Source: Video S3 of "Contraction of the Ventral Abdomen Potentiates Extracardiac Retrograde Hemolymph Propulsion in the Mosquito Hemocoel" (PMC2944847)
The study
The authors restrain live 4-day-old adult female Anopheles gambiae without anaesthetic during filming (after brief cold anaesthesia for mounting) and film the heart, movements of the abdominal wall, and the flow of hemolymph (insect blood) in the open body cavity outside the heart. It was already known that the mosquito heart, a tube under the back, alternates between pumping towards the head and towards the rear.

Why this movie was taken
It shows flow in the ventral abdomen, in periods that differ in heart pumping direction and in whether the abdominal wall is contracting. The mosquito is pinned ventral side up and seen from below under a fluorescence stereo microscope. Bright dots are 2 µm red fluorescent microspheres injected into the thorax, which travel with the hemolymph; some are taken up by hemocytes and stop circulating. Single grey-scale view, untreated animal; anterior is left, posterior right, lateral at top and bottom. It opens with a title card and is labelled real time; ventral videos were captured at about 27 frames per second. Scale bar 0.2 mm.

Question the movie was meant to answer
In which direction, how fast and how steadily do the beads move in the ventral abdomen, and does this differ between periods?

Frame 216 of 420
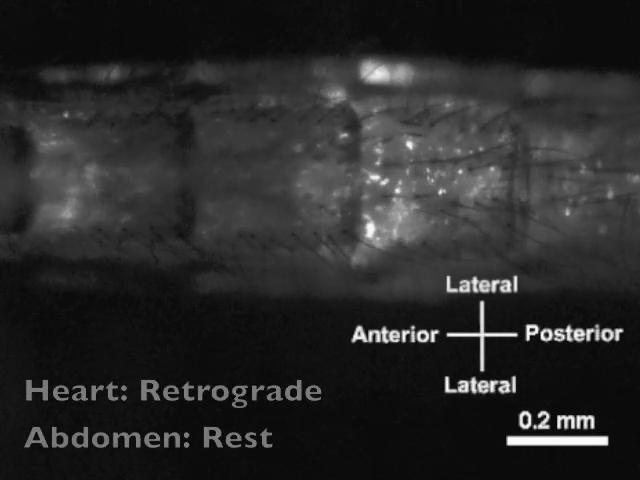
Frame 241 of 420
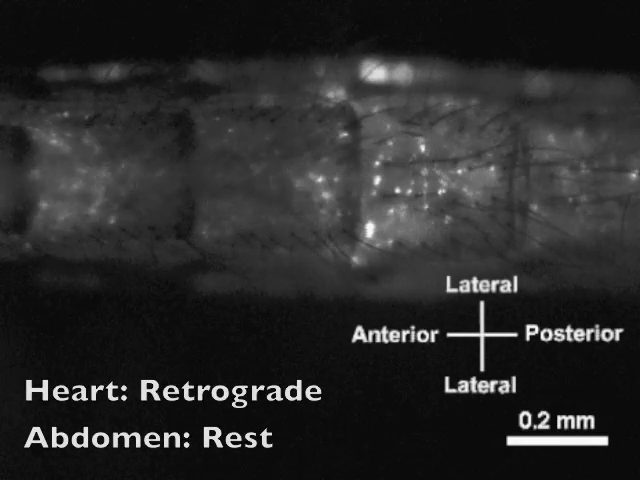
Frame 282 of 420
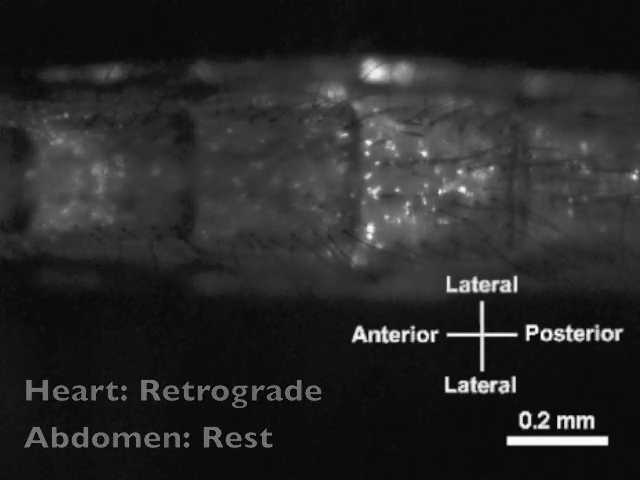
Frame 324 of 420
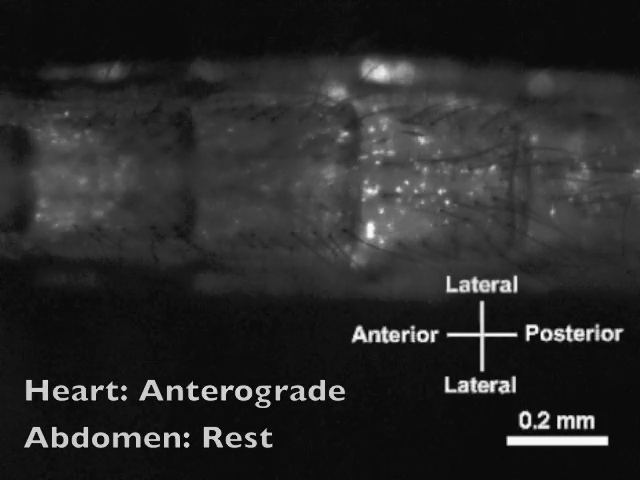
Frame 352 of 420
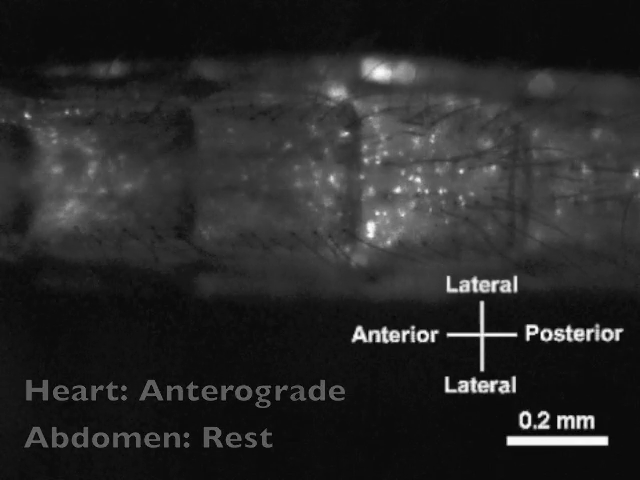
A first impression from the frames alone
Ventral flow at rest moves in steps at about the heart rate, in both heart directions. Seen: with borders and bristles still, beads drift headward and then tailward in steps about 0.45 s apart, at net speeds of tens of micrometres per second. Established: the heart rate reported for this species is close to this. Inference: single heartbeats reach the ventral cavity and are not smoothed out by body-wall compliance, so ventral beads could report heart rate and direction without viewing the heart.

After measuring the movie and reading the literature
Each heartbeat rocks blood in mosquito's resting belly
In one filmed mosquito, beads in the belly's blood rock back and forth about 2.4 times a second while the belly is labelled "at rest", and the sides of the abdomen narrow slightly at the same rate, mostly at the front when the heart pumps backward and at the rear when it pumps forward.

The first reader saw ventral beads move in steps about 0.45 s apart at rest, in both heart directions, with still borders, and inferred that single heartbeats reach the ventral cavity.

What cannot be settled comes first. The heart is hidden in this movie and nobody stopped it, so cause rests on another movie, on timing and on direction.

The rhythm is real. With the repeated third frame removed, bead velocity oscillates every 12.0-12.5 frames (0.40-0.42 s) in most segments, well above shuffled controls, with the heart pumping either way. Seven successive peaks in the retrograde period and four in the anterograde one are evenly spaced. Net drift is headward, then tailward, at tens of micrometres per second. The motion is tidal rather than stepped, and the last segment lacks a clear rhythm in the retrograde period.

The side borders are not still. In the retrograde period the front of the abdomen narrows nine times in a row, upper and lower edges in antiphase, by about 2 µm amplitude per side. After the reversal the front nearly stops and the upper rear edge pulses, five of five expected beats. Phase runs rearward in 7 of 7 overlapping two-beat windows, then forward in 3 of 3. Overt contractions come only every ~36 frames and, in the paper, travel only rearward, so they do not explain this.

Video S1 shows the heart. Bead motion runs near its period at rest and shifts to the wall's slower rhythm in contractions. Correlation with heart pulses beats surrogates in both retrograde periods; anterograde rest passes in one of two. Video S2 repeats the rhythm only in the retrograde period.

Against the wall pulse: neither side-view movie repeats it. S1's ventral edge is still at the beat, S2's edges sway together. Wall-bead coupling holds at the front in the retrograde period (r=0.83, p=0.003) but is not significant at the rear in the anterograde one (p=0.30).

The paper already states the retrograde half, with this movie cited: discrete pulses from each heart contraction. For anterograde rest it says random migration, though gross 186 against net 26 µm/s implies rocking. The nearest other paper opened, on beetle pressure, already sees likely heartbeat peaks in the body cavity.

Verdict: observation partly confirmed, cardiac origin likely, still-wall reasoning wrong. What is left as new is beat-regular flow in anterograde rest and a side-wall pulse that changes ends, in one animal over about thirteen beats; what moves the wall is untested.

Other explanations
1. Weak, uncaptioned wall contractions. For: the side wall does move at the bead rhythm, and the paper's mean contraction rate of 1.98 Hz is not far off. Against: overt contractions here come every ~36 frames; phase runs forward in anterograde/rest, 3 of 3 windows; none start in retrograde periods; S1's ventral edge is still at the beat in retrograde periods while beads move with the heart. About 5% for retrograde, 20% for anterograde.
2. Gut or ventral diaphragm rhythm independent of the heart. Against: it would have to switch ends and direction at reversal and match the heart in S1. About 4%.
3. Whole-body sway, vibration or focus. Against: upper and lower edges antiphase in S3, and the effect switches ends. For: S2's two edges move in phase, so sway does occur in that movie. About 1-2% for the S3 beads.
4. Repeated frames. Removed; 3-frame cycle; bead speed equal for 1- and 2-frame gaps (1.37 vs 1.26 px). Under 1%.
5. Beads fixed to tissue. Some are, but others drift tens of px and reverse. Under 1%.

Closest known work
NEAREST: PMC2944847 (source, opened): same beat-linked pulses in retrograde periods. Left as new: a regular 2.4 Hz rhythm in anterograde/rest, where the paper says random migration, and the side-wall narrowing that changes ends, both in one animal.
PMC6465363 (opened, passages): beetle hemocoel pressure; small peaks "likely represent the heartbeat"; tidal flow with heart reversal called well known in Diptera. Same: beats reach the open cavity. Differs: pressure, thorax, no wall pulse tied to reversal. It cites Wasserthal 2012 (blowfly heartbeat reversal, abdominal movement, pressure), the likeliest prior report; not found in a check and not read.
PMC10036482 (opened, passages): grasshopper wing particles pulse then stop or reverse (0.21-0.81 Hz). Differs: wing veins.
PMC3061581 (opened, passages): abdominal coelopulses in moth pupae by MRI. Differs: slow pupal movements.
PMC6121077 (opened, search words not matched): mosquito intracardiac flow.
The 2010 mosquito heart mechanics paper (ref 3) was searched for and not found.

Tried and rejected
AGAINST MY READING: S1's ventral edge shows no beat-rate motion. S1's dorsal edge does (0.18-0.85 px retrograde, off 0.10-0.29), but beads in the heart lie on it, so it is not evidence. S2's edges move in phase and do not switch ends. Rear narrowing vs beads in anterograde is not significant (p=0.30 and 0.47), and front narrowing vs last-segment beads in the same window gives an unexplained p=0.007; in retrograde only the anterior segment couples (r=0.83), the next is p=0.11 and the other two show none. Many correlations in checks are uncorrected.

VOID: edge and wall-bead numbers of a check (sign error, diverged), replaced by a check, which passed a sign test. Dark-border tracking jumped between lines. Bristle tracking shows 0.05-0.1 px in step with beads, probably bead light leaking in. Patches beside the printed labels are pinned by the overlay, so the lower rear edge, and hence true narrowing at the rear, cannot be checked from both sides.

